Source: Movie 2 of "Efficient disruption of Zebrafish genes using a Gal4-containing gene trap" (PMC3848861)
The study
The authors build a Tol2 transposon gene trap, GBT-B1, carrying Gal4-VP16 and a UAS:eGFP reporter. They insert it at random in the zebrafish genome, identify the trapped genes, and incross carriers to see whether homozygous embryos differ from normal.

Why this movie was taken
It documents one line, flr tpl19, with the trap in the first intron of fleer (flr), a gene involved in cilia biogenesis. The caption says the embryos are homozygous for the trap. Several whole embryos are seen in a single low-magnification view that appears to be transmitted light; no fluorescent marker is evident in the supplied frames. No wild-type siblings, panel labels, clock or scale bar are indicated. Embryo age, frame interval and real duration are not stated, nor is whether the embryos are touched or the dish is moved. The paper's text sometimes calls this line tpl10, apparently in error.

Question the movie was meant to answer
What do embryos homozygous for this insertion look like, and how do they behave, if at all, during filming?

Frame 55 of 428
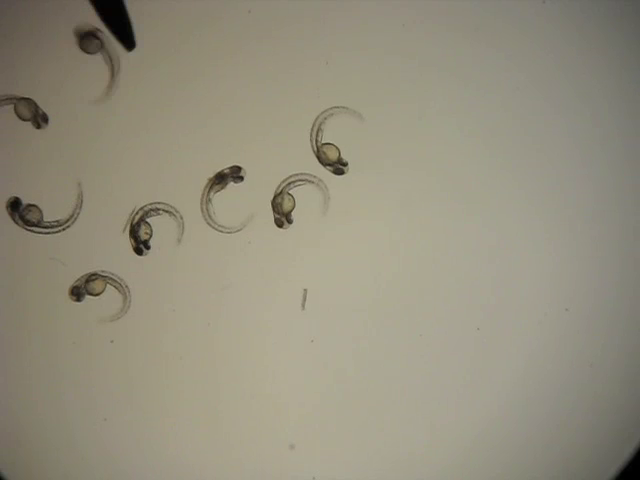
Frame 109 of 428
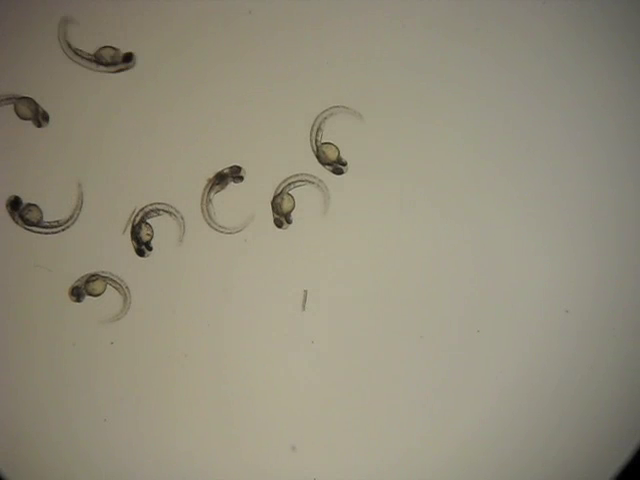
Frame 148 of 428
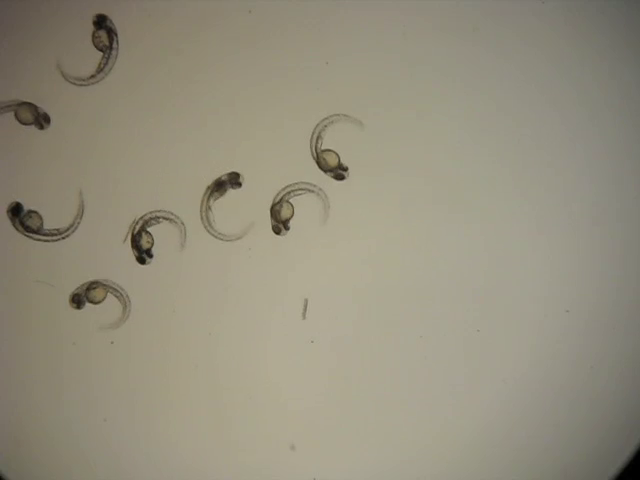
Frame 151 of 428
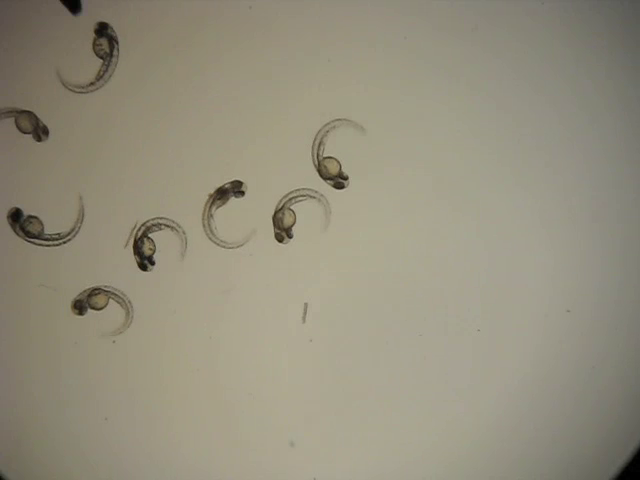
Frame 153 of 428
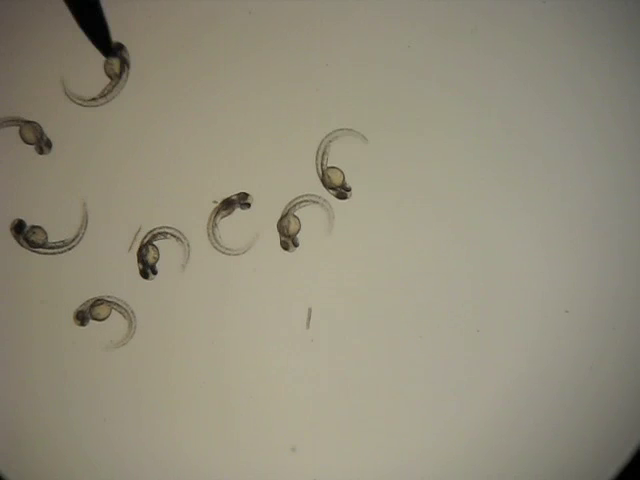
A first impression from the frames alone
Touch-evoked swimming becomes sustained circling nearly on the spot, always head-first toward the belly. Seen: after contacts near frames 54 and 228 the embryo folds into a ring, then turns repeatedly in one sense with little net travel (about six turns, then about five), while its neighbours stay put. Established: wild-type touch responses at about two days usually carry the animal away. Inference: touch, motor and muscle pathways work, and the ventrally bent axis turns thrust into torque. Unresolved point: in every pose where the flank can be judged, this embryo shows the viewer the same flank. 'Toward the belly' and 'one rotational sense' are therefore a single observation here, and an ear or one-sided motor bias has not been separated from body geometry.

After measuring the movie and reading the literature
Curled mutant fish spins in place when touched
One of eight zebrafish embryos with a cilia-gene mutation and a tail curled toward the belly was poked, and both times it swam it only turned in tight circles toward its belly side, ending almost where it began.

What cannot be tested comes first. The movie has no wild-type sibling, no view of the otoliths, and no trial with the touched embryo on its other flank. The cause of the circling is therefore inferred, and the count is one embryo of eight in view.

The observation itself holds. After contact near frame 54, and again near 228, the embryo folds into a ring and then turns until about frames 131 and 289. Tracking gives 5.1 turns over frames 62-131 and 4.7 over 232-289, about 27 degrees per frame, counter-clockwise on screen. Turning is in that sense in 62 of 65 and 51 of 54 steps. The tail lies on the inner side in 127 of 127 tracked frames, and the yolk is inside the turn in the frames viewed. The centroid ends 6-8 pixels from its start, about a tenth of a body length. The head moves forward in most steps, but only about 4 pixels, while circling about 30 pixels from the middle: a pivot more than a swim. Neighbours are not seen swimming.

Three results count against the simple reading. Six further tool approaches between the bouts started no circling, with clear contact in at least three, so the touch response is inconsistent. If the bend drives the turning, more bent frames might turn faster; they did not, though rolling confounds that measure. And this animal always shows the same flank, so 'toward the belly' and 'counter-clockwise' are one observation.

Body shape is still the best explanation, at about 60%: a fixed ventral bend, present at rest, would turn tail thrust into rotation toward the belly. The bend and the turning are seen; the causal link is not tested. Ear-driven circling, about 20%, is the main rival, since the gene builds cilia and hair-cell and otolith mutants circle.

The paper's other movie has straight nsfa larvae and cannot test this. The paper reports curvature and kidney defects; the passages read describe no flr circling. Figures 3, 4 and 6 and both listed supplements do not show it. Figure S4B, which shows this line, was not available. The nearest known result is manganese-treated larvae that are curved, lie sideways and circle when startled. What is left as new is one fleer embryo doing so on touch: real, probably ordinary mechanics, and of low interest.

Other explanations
1) Vestibular (ear) circling, about 20% as main cause. For: fleer is a cilia gene; failing to stay upright and circling are hair-cell mutant signs (PMC8016283); circling occurs in otolith mutants (PMC6531356); this embryo lies on its side and rocks. Against: the bend precedes swimming and the turn is always to its inner side. Untested: otoliths not visible here.
2) One-sided left-right motor bias, about 7%. Lying on its flank, such a bias would act mainly out of the image plane. Rocking means it is not excluded.
3) Prolonged motor bursts, as proposed for manganese-treated larvae (PMC4213728), about 8%. Could explain long bouts; untestable without the frame interval.
4) Artefact (tool push, dish movement, tracking), under 5%. Bout 1 continues about 70 frames after the tool leaves at frame 58, and bout 2 about 48 after it leaves at 241; the dish is nearly still through most of both bouts; neighbours do not rotate.

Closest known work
Nearest: PMC4213728 (passages opened). Manganese-treated larvae have curved spines, float sideways and swim in circles, spontaneously and on vibration. Same: curved, side-lying, evoked circling. Differs: chemical cause, and the authors favour neuromast and motor-burst causes. Left as new: only that one fleer homozygote does this on touch, toward the belly side.
PMC8016283 (passages opened): mechanotransduction mutants fail to stay upright and circle; dcdc2 cilia-gene morphants similar; attributed to hair cells, not curvature.
PMC6531356 (passages opened): otolith mutants with circling; no fixed curl in those passages.
PMC6089837 (passages opened): scospondin curled-down mutants; no circling description matched.
PMC13642170 (passages opened): 2-day touch assay; burst swimming; no curled fish.
PMC7591253 and PMC4938675 (searched inside): nothing relevant.
Ten searches found no open paper describing circling in fleer mutants; that does not show it is unreported.

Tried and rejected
Dish motion: mainly before about frame 60 and between about 141 and 181; nearly still during most of both bouts. Repeated frames: none below threshold near the embryo. Failed or void tracks: bout 2 in a check, bout 1 in a check, bout 2 partly; replaced by checks. Misplaced neighbour boxes redone. Chord-versus-turn test of the bend explanation: negative. No speed, duration or beat frequency is given, as frame interval and scale are unknown.

